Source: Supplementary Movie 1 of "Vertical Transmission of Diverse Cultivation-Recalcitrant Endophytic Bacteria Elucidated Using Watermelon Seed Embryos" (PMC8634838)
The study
The authors take stored dry watermelon seeds apart and look for bacteria in the wash water, seed coat, perisperm membrane and embryo, using plating, live microscopy, fluorescent staining and 16S rRNA sequencing.

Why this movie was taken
It shows the first wash of seeds that had not been disinfected, as one of a series of live samples from different seed parts. Seeds (the detailed experiments use cultivar Arka Manik) were vortexed in filter-sterilized water, 100 µl per seed; in the plating test this took 20 min with 0.01% Tween-20. A 10 µl drop was put under a 22 × 22 mm cover glass and filmed in bright field at 1000×. There is one panel. No stain is mentioned, so colours do not report any marker. The printed clock runs from 00:00:00 to 00:00:28, apparently seconds. There is no scale bar, and the paper does not identify individual particles in this view.

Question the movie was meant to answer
Are bacterial cells visible in the seed wash water, how many, and do they move?

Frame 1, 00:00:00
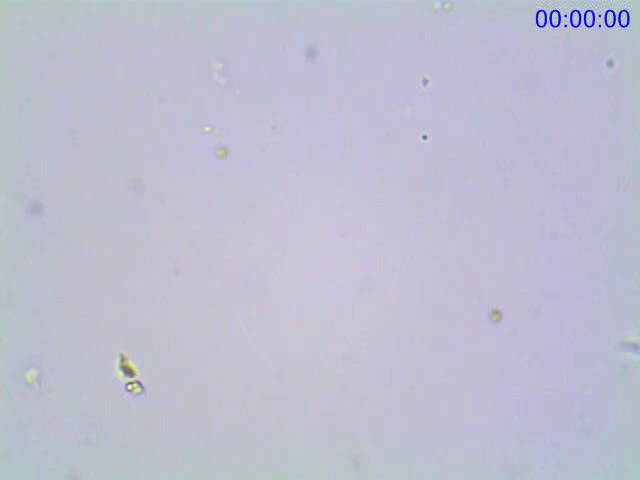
A dry watermelon seed encloses its embryo in a thin perisperm membrane and a hard coat, and each layer can harbour bacteria. In stored seeds generally, such cells survive desiccation with metabolism nearly halted, some as spores; sequencing of cucurbit seeds elsewhere found spore-formers such as Bacillus and Paenibacillus dominant (PMC7441238). This wash probes the outermost community: vortexing non-disinfected seeds in sterile water should free loosely held surface cells, while bacteria lodged deeper in the coat, membrane or embryo should mostly stay behind. Rewetted cells may regain activity at different speeds, and only those with working flagella and enough energy can swim. A live cell without them still jitters by Brownian motion, as does inert debris of similar size, so the movie has to separate directed paths from jitter or shared drift.

At the start, the wash holds a sparse, mixed suspension. A few compact dots are small enough to be bacteria or spores, but none is convincingly rod-shaped or dividing. The larger rounded bodies could be fungal spores, yeast or seed-derived granules, and the angular, refractile piece with a paired body beside it is probably seed-coat debris, perhaps with attached cells. Some faint, blurred discs may be particles at other depths and others dirt in the optics, so a count in this plane is uncertain both ways. Without stain, refraction and absorption reveal neither identity nor viability, and one frame cannot show motility.

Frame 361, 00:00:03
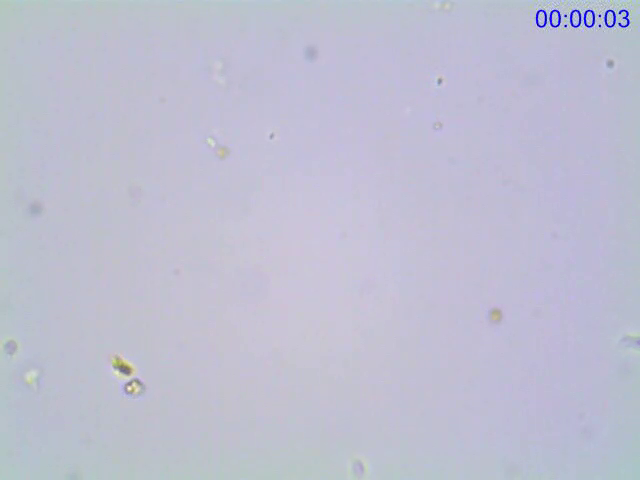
The small suspended bodies are being jostled and turned by the water, and none swims persistently over these three seconds. Beside the upper rounded body, one refractile particle now shows a short rod-like profile as it rotates and edges closer, so my earlier statement that nothing looked rod-shaped needs softening: this is a plausible bacterium, though a fragment could look similar. Two compact dots wander by short, irregular steps, fading and sharpening as they change depth. Because the larger rounded bodies stay put, stage movement cannot explain this. Brownian motion probably does, although both dots end displaced the same way, so weak local flow or feeble motility remains possible.

The angular fragment rocks and tilts while its neighbour stays nearly in place and shows several lobes, suggesting loosely associated pieces, the lobed one perhaps a small cell cluster. Another body drifts in beside the debris, passing through focus. Such depth changes make a count from any single moment unreliable.

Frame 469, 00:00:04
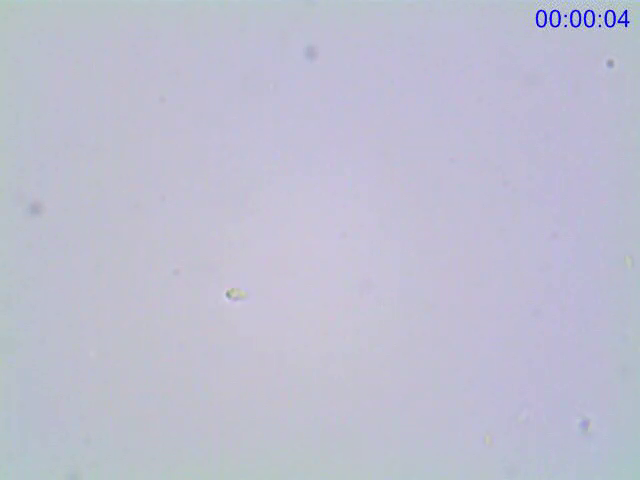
The washed-off particles are swept away together, so this abrupt change is transport of the sample, not swimming. For most of the second they share a slight slow drift while the smallest dots add their own irregular steps, and one switches from a pale ring to a dark point as it changes depth. That is the behaviour expected of Brownian particles, whether bacteria or debris. Then the angular fragment, its lobed neighbour, the rounded bodies and the dots all streak in the same direction, most simply because the slide was moved to another area.

Several blurred discs and one compact dark dot never shift while everything else travels, so these are probably dirt in the optics and should not be counted as particles.

The new area holds one small oblong refractile body, possibly a cell pair or a fragment, and only a few fainter ones, suggesting patchy, low particle density. No self-propelled cell can be identified yet.

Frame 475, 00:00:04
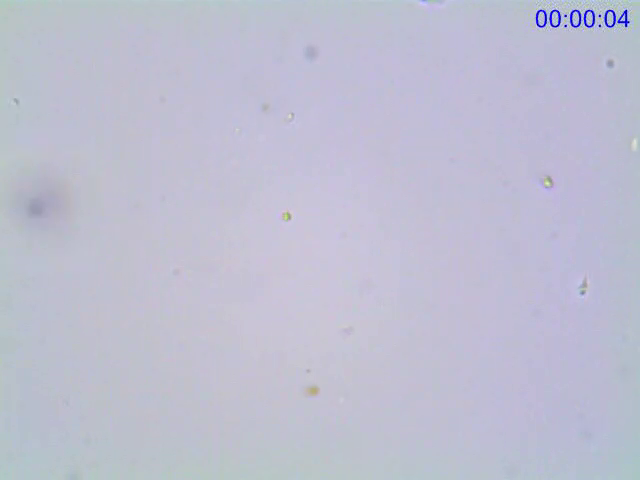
The wash suspension is unevenly loaded with material from the seed surface: within the same second, a nearly empty area gives way to one with roughly ten small bodies. The whole set of particles has been replaced while the optical dirt stays fixed, so the slide has probably been moved again, and neither growth nor swimming accounts for the increase. This supports patchiness but weakens my suggestion of generally low density.

The bodies remain mixed. Two compact, rounded refractile ones could be spores, yeast or seed granules, and one that seems to absorb more light may be pigmented coat material or a fungal spore. A small angular piece has a dark body against it, and several faint specks fall within the bacterial size range, though none has a diagnostic shape. A broad new shadow around one fixed disc is probably a larger fragment or clump far from focus. Because the field was displaced, no cell's own motion can be judged over this interval.

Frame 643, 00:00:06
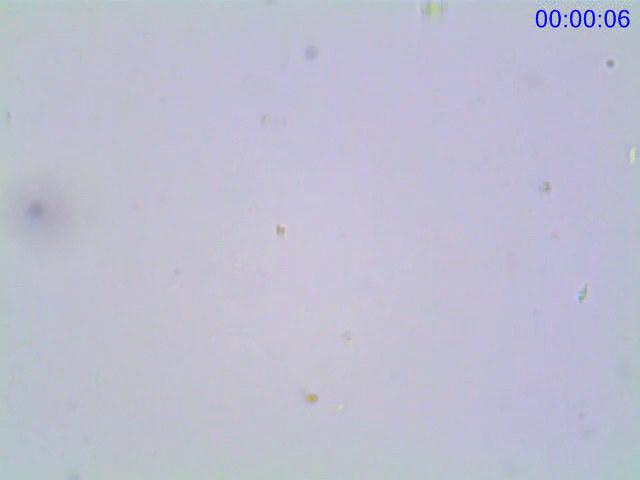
The small bodies shaken from the seed surface keep tumbling and jittering, and this time the area is held for about a second and a half, long enough to follow them. A short elongated body swings from upright to crosswise within about a tenth of a second, after staying near upright for most of a second, and it drifts no more than about its own length. I can now say that one speck shows a short-rod profile. It is a plausible bacterium, but so quick a turn without progress fits thermal rotation better than swimming.

The central rounded body resolves into two lobes and keeps them, so it may be a cell pair or an irregular seed fragment. It slips about one body width one way while a tiny dot near the rod drifts a similar distance the opposite way, which fits independent Brownian steps better than a shared current. The late shift shared by most particles is drift or stage movement.

Most bodies turn from bright to dark and then fade almost together, probably from refocusing, so these changes do not show death or vertical swimming. The lower body stays dark throughout, supporting real pigment.

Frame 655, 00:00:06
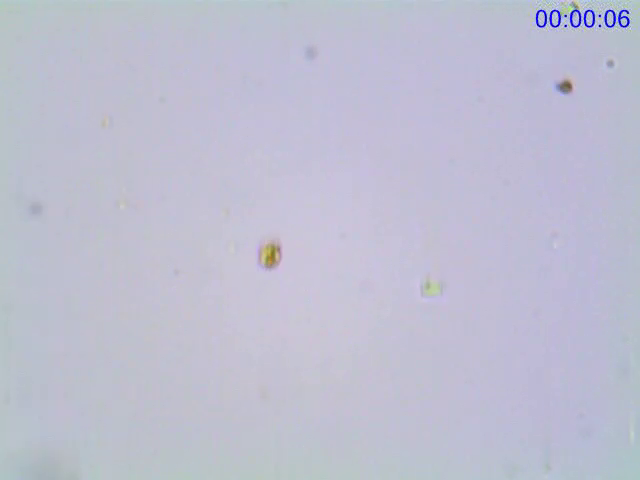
Carried sample, not cell movement, explains this interval: after a brief pause, the particles from the seed surface slide together in one direction and keep their spacing, as expected from moving the slide. The broad shadow travels with them and separates from the fixed disc, supporting the earlier idea that it is a real clump or fragment far from focus.

The incoming area holds a much larger, strongly absorbing oval body. It is too large beside the bacterium-sized specks to be an ordinary single bacterium, and could be a pigmented fungal spore or a piece of seed coat; the dark streaks inside it run along the direction of travel, so they may be smear and not internal walls. A compact dark body nearer the edge may be similar material. A pale refractile body also looks flat-sided only while it travels; its rim was rounded at rest, so a cell or granule is as likely as a crystal.

Several faint refractile specks lie near the oval body. Those that travel with it are small enough to be bacteria or spores, but show no diagnostic shape, while one that holds its place is optical dirt. During this shift swimming cannot be judged.

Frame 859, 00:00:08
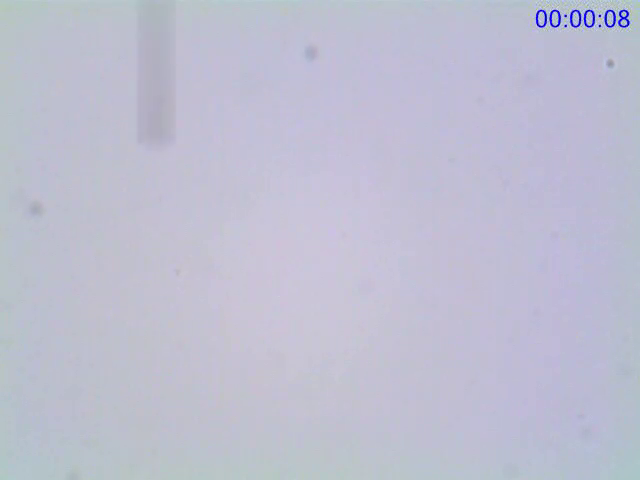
The seed wash holds material that barely moves once the slide stops, so none of these bodies shows swimming. The compact dark body and the lobed piece travelled together into a new area with their spacing kept. Over the next second or two the lobed piece tilts and creeps by less than its own width, while its neighbours stay in place, as expected of loose debris or clumped cells nudged by thermal motion.

A short, pale rod-like body sits against a dark round granule. It keeps its position and orientation, so it is probably stuck to the glass: perhaps a bacterium on a seed particle, perhaps one irregular fragment. Three tiny dots in a row also hold formation, as attached cells or granules might. Brightness reverses and returns with focus, so it says nothing about cell state.

The slide then moves fast again, and a broad, pale band with straight sides along the direction of travel is probably one large absorbing body smeared by that motion. Little else can be seen, but smaller particles would be smeared out of sight too, so the area cannot be called empty.

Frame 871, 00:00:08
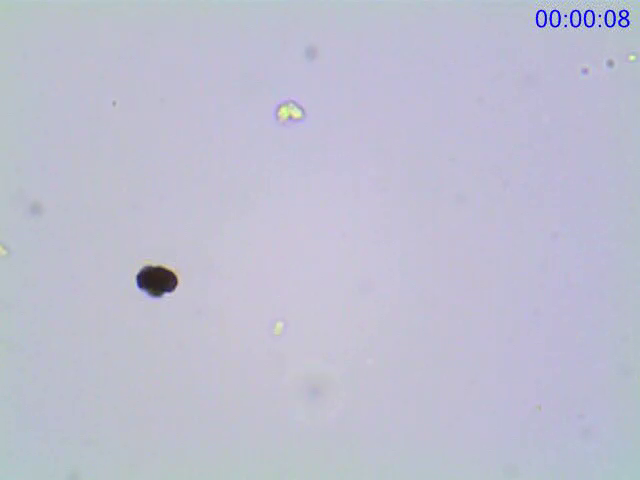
The wash carries a dense, strongly absorbing body with a bumpy outline, brought into view by slide movement rather than by anything swimming. Its width and sideways position match the smeared band of the previous note, so they are the same body, first in fast travel and now at rest. Smaller particles that the smear had hidden are visible again. Far larger than the bacterium-sized specks, the body could be pigmented seed coat, soil or a clump of dark fungal spores.

The two-lobed refractile body nearby may be paired yeast or spores, or a seed-derived granule. Below them lies a short oblong refractile body, a plausible rod-shaped bacterium or a splinter of debris. A few compact dots are also small enough to be bacteria, while a new hazy disc is probably a real particle at another depth.

Once stopped, the bodies hold their positions, but too briefly to rule out motility.

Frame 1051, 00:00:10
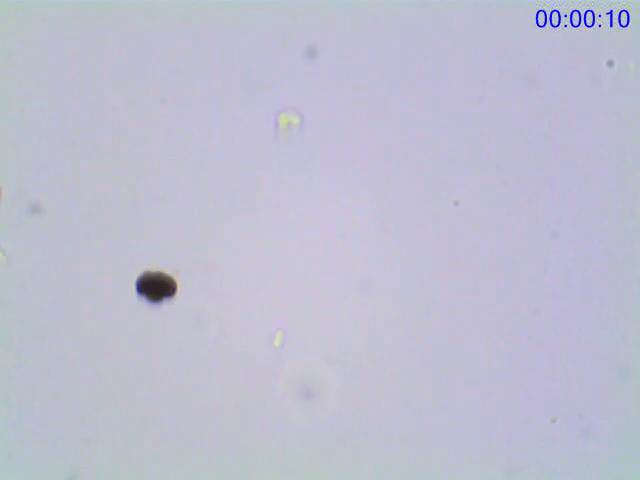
The oblong body rocks in the water without travelling, so the best rod-shaped candidate here behaves like a passive particle. It tilts away from its starting angle and swings back over roughly a second and a half while wandering less than its own length. A non-motile bacterium would do this, and so would a splinter of seed material. The dark lobed body and the two-lobed one barely move, probably because they are larger, settled or stuck to the glass.

A tiny dot near the edge of the area creeps steadily one way, by about one length of the oblong body in under two seconds. Another small dot shifts nearly as far in the same sense within about half a second before going out of focus, while a third stays close to its starting place. Slow local flow or chance Brownian drift is likelier than swimming, though feeble motility remains possible.

The final common shift is sample movement. The hazy disc moves with it, supporting a real particle, but one compact dot stays fixed and is probably optical dirt.

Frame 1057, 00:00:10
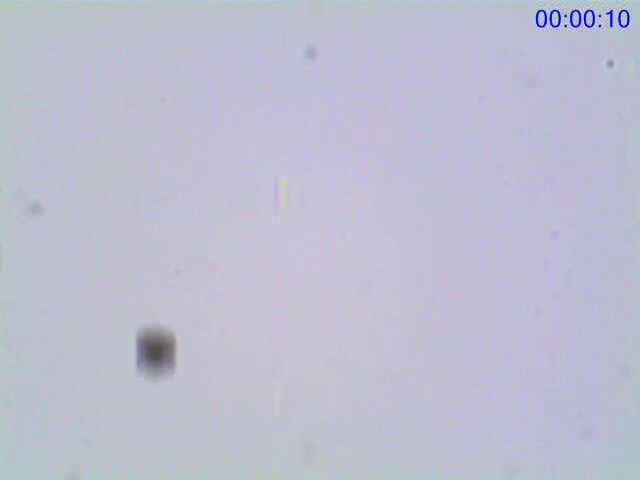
The washed-off bodies are being carried with the slide again, so no cell has moved by its own effort here. The large absorbing body, the two-lobed one and the oblong rod candidate all streak the same way by similar distances and keep their spacing, while the optical dirt stays fixed. Swimming cells would take separate paths, and Brownian steps would be far smaller for the large body than for the rod.

The absorbing body smears into a paler, round-ended band of unchanged width, just like the band seen before it first came to rest, which directly supports reading that band as this same body in fast travel. It has not broken up or lost pigment. The tiny dots can no longer be found, most likely because their faint contrast is smeared out, so bacterium-sized cells would be undercounted now. The dot that crept steadily is among those lost, leaving flow, diffusion and feeble motility unresolved for it.

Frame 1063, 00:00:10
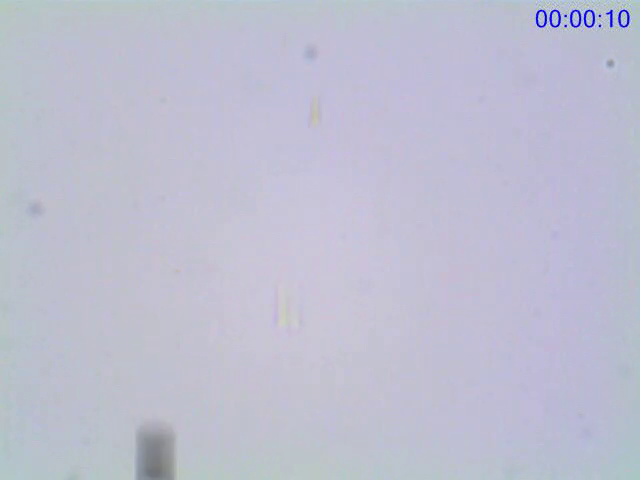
The washed-off material is still riding with the slide, so this interval tells us about what the wash contains, not what its cells can do. The absorbing body and the two-lobed one move the same way by nearly equal distances, while the optical dirt stays fixed. Both smears have lengthened, so the slide is probably moving faster. The absorbing body is now leaving the area, and the oblong rod candidate is no longer visible. An equal shift would have carried it out too, so its loss does not suggest that it swam off, lysed or sank.

A narrow refractile body enters from the opposite side, smeared along the same direction. It is slimmer than the two-lobed body and could be a bacterium, a spore or a seed splinter, but the smear hides its true length and shape. The rod candidate was followed for only a second or two, so feeble motility in it was never fully excluded.

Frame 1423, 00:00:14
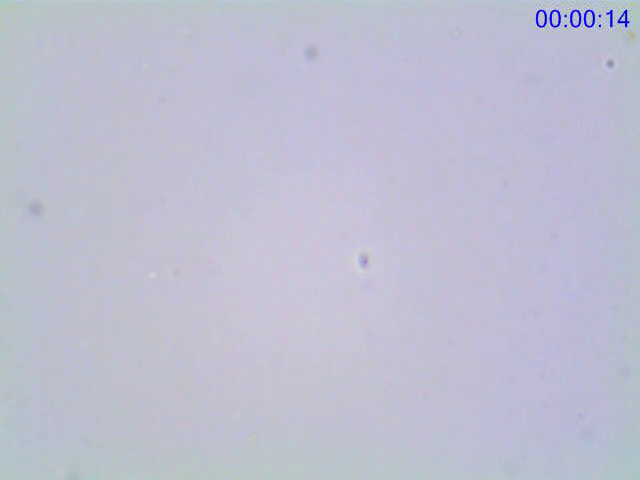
The wash water turns these bodies without carrying them far, so none shows propulsion in either area that comes into view. In the first, held for about two seconds, the large refractile oval swings upright almost in place. The compact dark body wanders less than its own length and shows a bright, short oblong outline as focus changes. At least four of the smaller bodies end displaced the same sideways way by roughly their own size, while one near the edge moves out and back and the large bodies stay put. Weak local flow therefore probably adds to Brownian jitter, and neither needs swimming. One faint blur resolves into a crooked row of granules, perhaps a small cell cluster or flaking seed material.

The slide then moves to a much emptier area, again supporting patchy loading. As focus sharpens, an oblong body gains a dark interior, an optical change rather than growth. A tiny bright dot, a possible bacterium or spore, shifts more than this body at first, then both hold still. That brief step is not evidence of swimming.

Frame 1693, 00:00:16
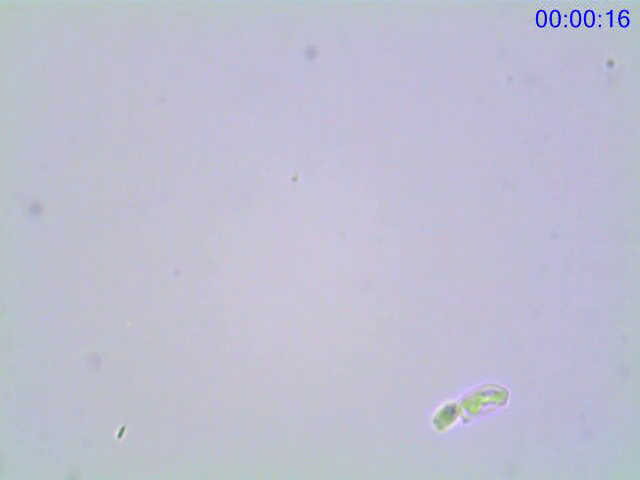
The seed wash yields its clearest rod so far, a slender, straight-sided body that the water turns but does not carry anywhere. After a fast slide movement it lies nearly crosswise, then within about half a second stands much steeper, while wandering less than its own length relative to the larger bodies. A bacterium is now more plausible than a splinter, though not proven. Turning without progress fits thermal rotation and gives no sign of swimming.

A large capsule-shaped body with uneven contents is joined end to end with a smaller one. They hold their angle and spacing, so they are probably attached: perhaps a yeast or fungal spore pair, perhaps seed tissue. A smooth oval nearby, also far larger than the rod, could be yeast or a spore. Their brightness and tint change together with focus, so chlorophyll cannot be inferred. The last common shift is sample movement; a hazy disc travels along, marking a real particle at another depth.

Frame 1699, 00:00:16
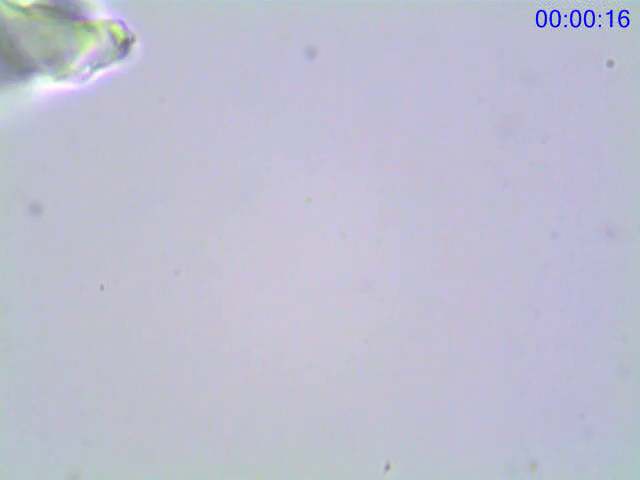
The wash carries pieces of solid material as well as loose cell-sized bodies. Slide movement has brought in the tip of a large, angular fragment, smeared at first and then sharp. Only part of it is in view, yet that part is much bulkier than the joined capsule-shaped pair. Its creased, refractile tip and blurred flank suggest a thick or folded piece, probably seed coat or dried fruit tissue torn loose by vortexing, though a mineral grain is possible. Such a piece could shelter attached bacteria that a count of free cells would miss, but none can be made out on it.

The slender rod and the capsule pair were carried out of view, so the rod's motility was tested only briefly. The hazy disc left with them while the optical dirt stayed, confirming it as a real particle. A short oblong body and a compact dark dot are now plausible bacteria or debris, but they have not been in view long enough to judge swimming.

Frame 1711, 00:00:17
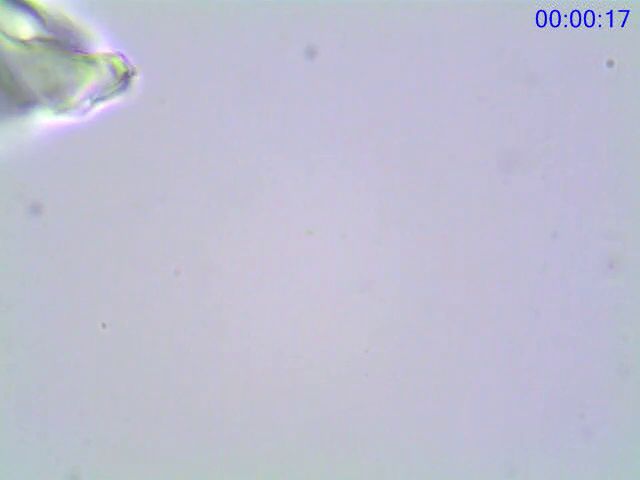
The wash water and its contents are being carried along with the slide, bringing more of the large seed-derived fragment into view. The fragment, the small dark dot, the hazy disc and two fainter specks all move the same way by similar distances, while the optical dirt stays fixed, so swimming is not needed to explain the shift.

The newly exposed part of the fragment shows overlapping, refractile edges that meet at the creased tip. It keeps its outline as it travels, which favours a stiff, folded sheet, probably seed coat or dried fruit tissue, over a compact mineral grain. No attached bacteria can be made out, though its thick, blurred parts could hide them.

The small dot travels slightly farther than the fragment, by about its own length. A Brownian step or its different depth could account for that, and the interval is too short to suggest motility. The short oblong body leaves with the common shift, its motility untested.

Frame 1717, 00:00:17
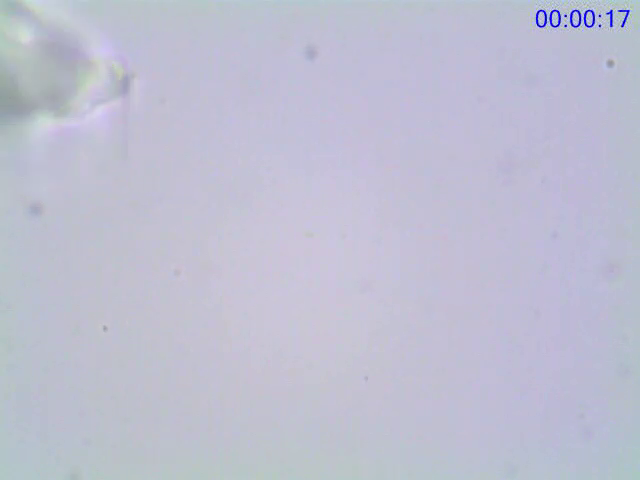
The seed-derived fragment is most likely being carried off again by the slide, and nothing in the wash shows movement of its own. Within a fraction of a second its creased tip and refractile edges soften and lose contrast, while a faint straight streak appears beyond the tip. A growing hypha could not extend this fast, and a trailing fibre is possible, but the smear of a fast shift explains both the streak and the fading better. The fragment has therefore probably not dissolved, unfolded or shed material.

The small dark dot is nudged slightly the same way but stays compact, without the smear expected if it shared the whole shift; image compression may have left it in place. A fainter speck appears farther along the same direction, but it cannot be matched securely to an earlier one. Neither displacement is evidence of swimming, and any bacteria on the fragment remain unresolved.

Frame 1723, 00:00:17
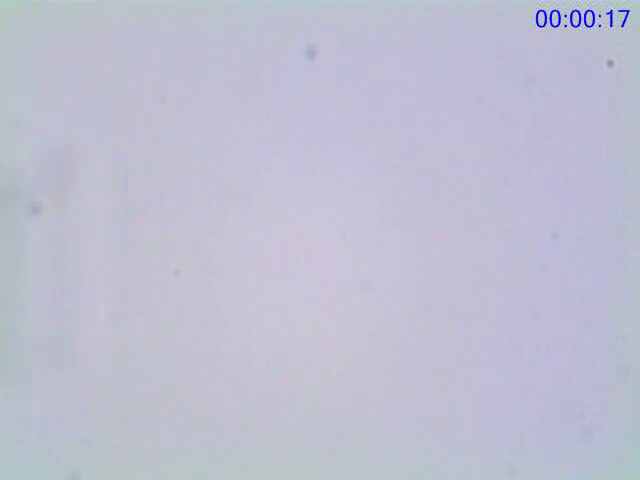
The seed-derived fragment is being swept along with the slide, and no cell shows movement of its own. Its refractile tip gives way to a broad, faint band, parallel to the streak seen beyond the tip and reaching much farther along that line. This supports fast-travel smear over a growing hypha or a trailing fibre. A piece this stiff would not dissolve or unfold within a fraction of a second, so the fading says nothing about its condition.

The small dark dot has also vanished, as expected of a faint particle carried off or smeared below detection, so its loss is not evidence of swimming or lysis. Two faint specks near the fragment's path hold their places while it travels, marking them as probable optical dirt, not bacteria. With these set aside, no bacterium-sized body can be counted with confidence, but smearing could hide free cells, so the wash here cannot be called empty.

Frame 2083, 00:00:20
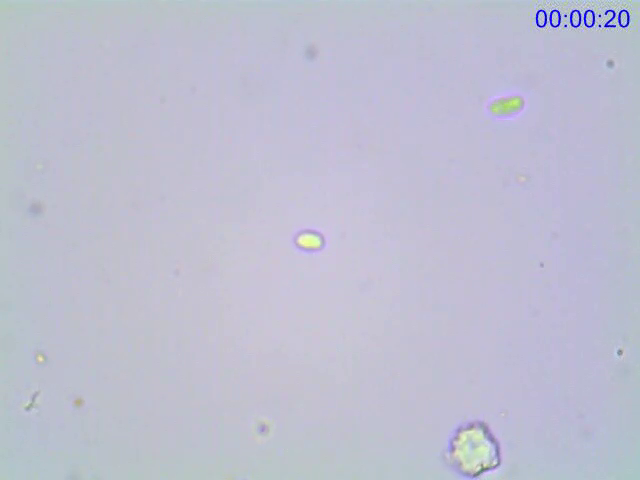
Thermal motion turns and nudges the smallest bodies from the seed surface, and none is shown to swim. In the first area reached as the slide stops, a slender refractile body is a plausible rod-shaped bacterium and stays nearly in place, while a tiny two-lobed body, perhaps a cell pair or joined granules, only rocks. A third changes from elongated to compact without travelling, as a rod turning end-on would.

Slide movement then brings in a capsule-shaped body with granular contents and a smooth oval. Both dwarf the plausible bacteria and could be yeast or fungal spores. A lumpy, rough-edged body could be a spore, pollen or debris. Near the area's edge, a thin, kinked body, possibly two rods end to end or a splinter, comes into clearer profile. A compact dark dot creeps steadily sideways by about two thirds of the capsule's length in a second and a half. A smaller dot on the same side shifts the same way while another compact dot stays put, so weak local flow with diffusion could explain this, though feeble motility remains possible. The capsule's interior changes with focus, not evident physiology.

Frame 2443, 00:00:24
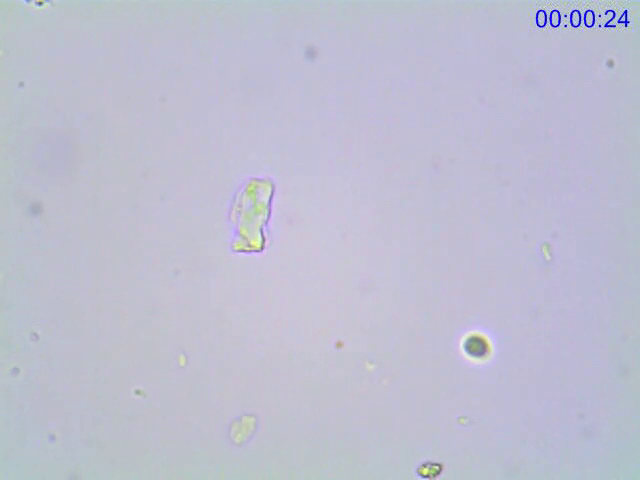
The seed wash carries several slender rods, and the water turns them without carrying them far. The capsule-shaped body and the oval first travel together as the slide moves, then the area is held for about two seconds. A tiny dark body tilts from nearly crosswise to oblique while creeping about its own length, and a small refractile rod near the opposite edge rocks almost in place. The larger capsule tilts only slightly, so the smaller bodies turning more freely fits Brownian rotation. The capsule's interior goes dark and bright again with focus.

The next area holds several short, slim rods among larger material, the best evidence yet for a rod-shaped population, though splinters shed by the angular plate beside them could look alike. One rod shrinks to a compact dot in under a second and then lengthens again at a new, crosswise angle without moving off, so it most likely tumbled through an end-on view. Another turns slowly to upright in place, and none swims, but the view is brief. The plate is probably seed coat or a crystal, and the rounded, haloed body a spore or yeast.

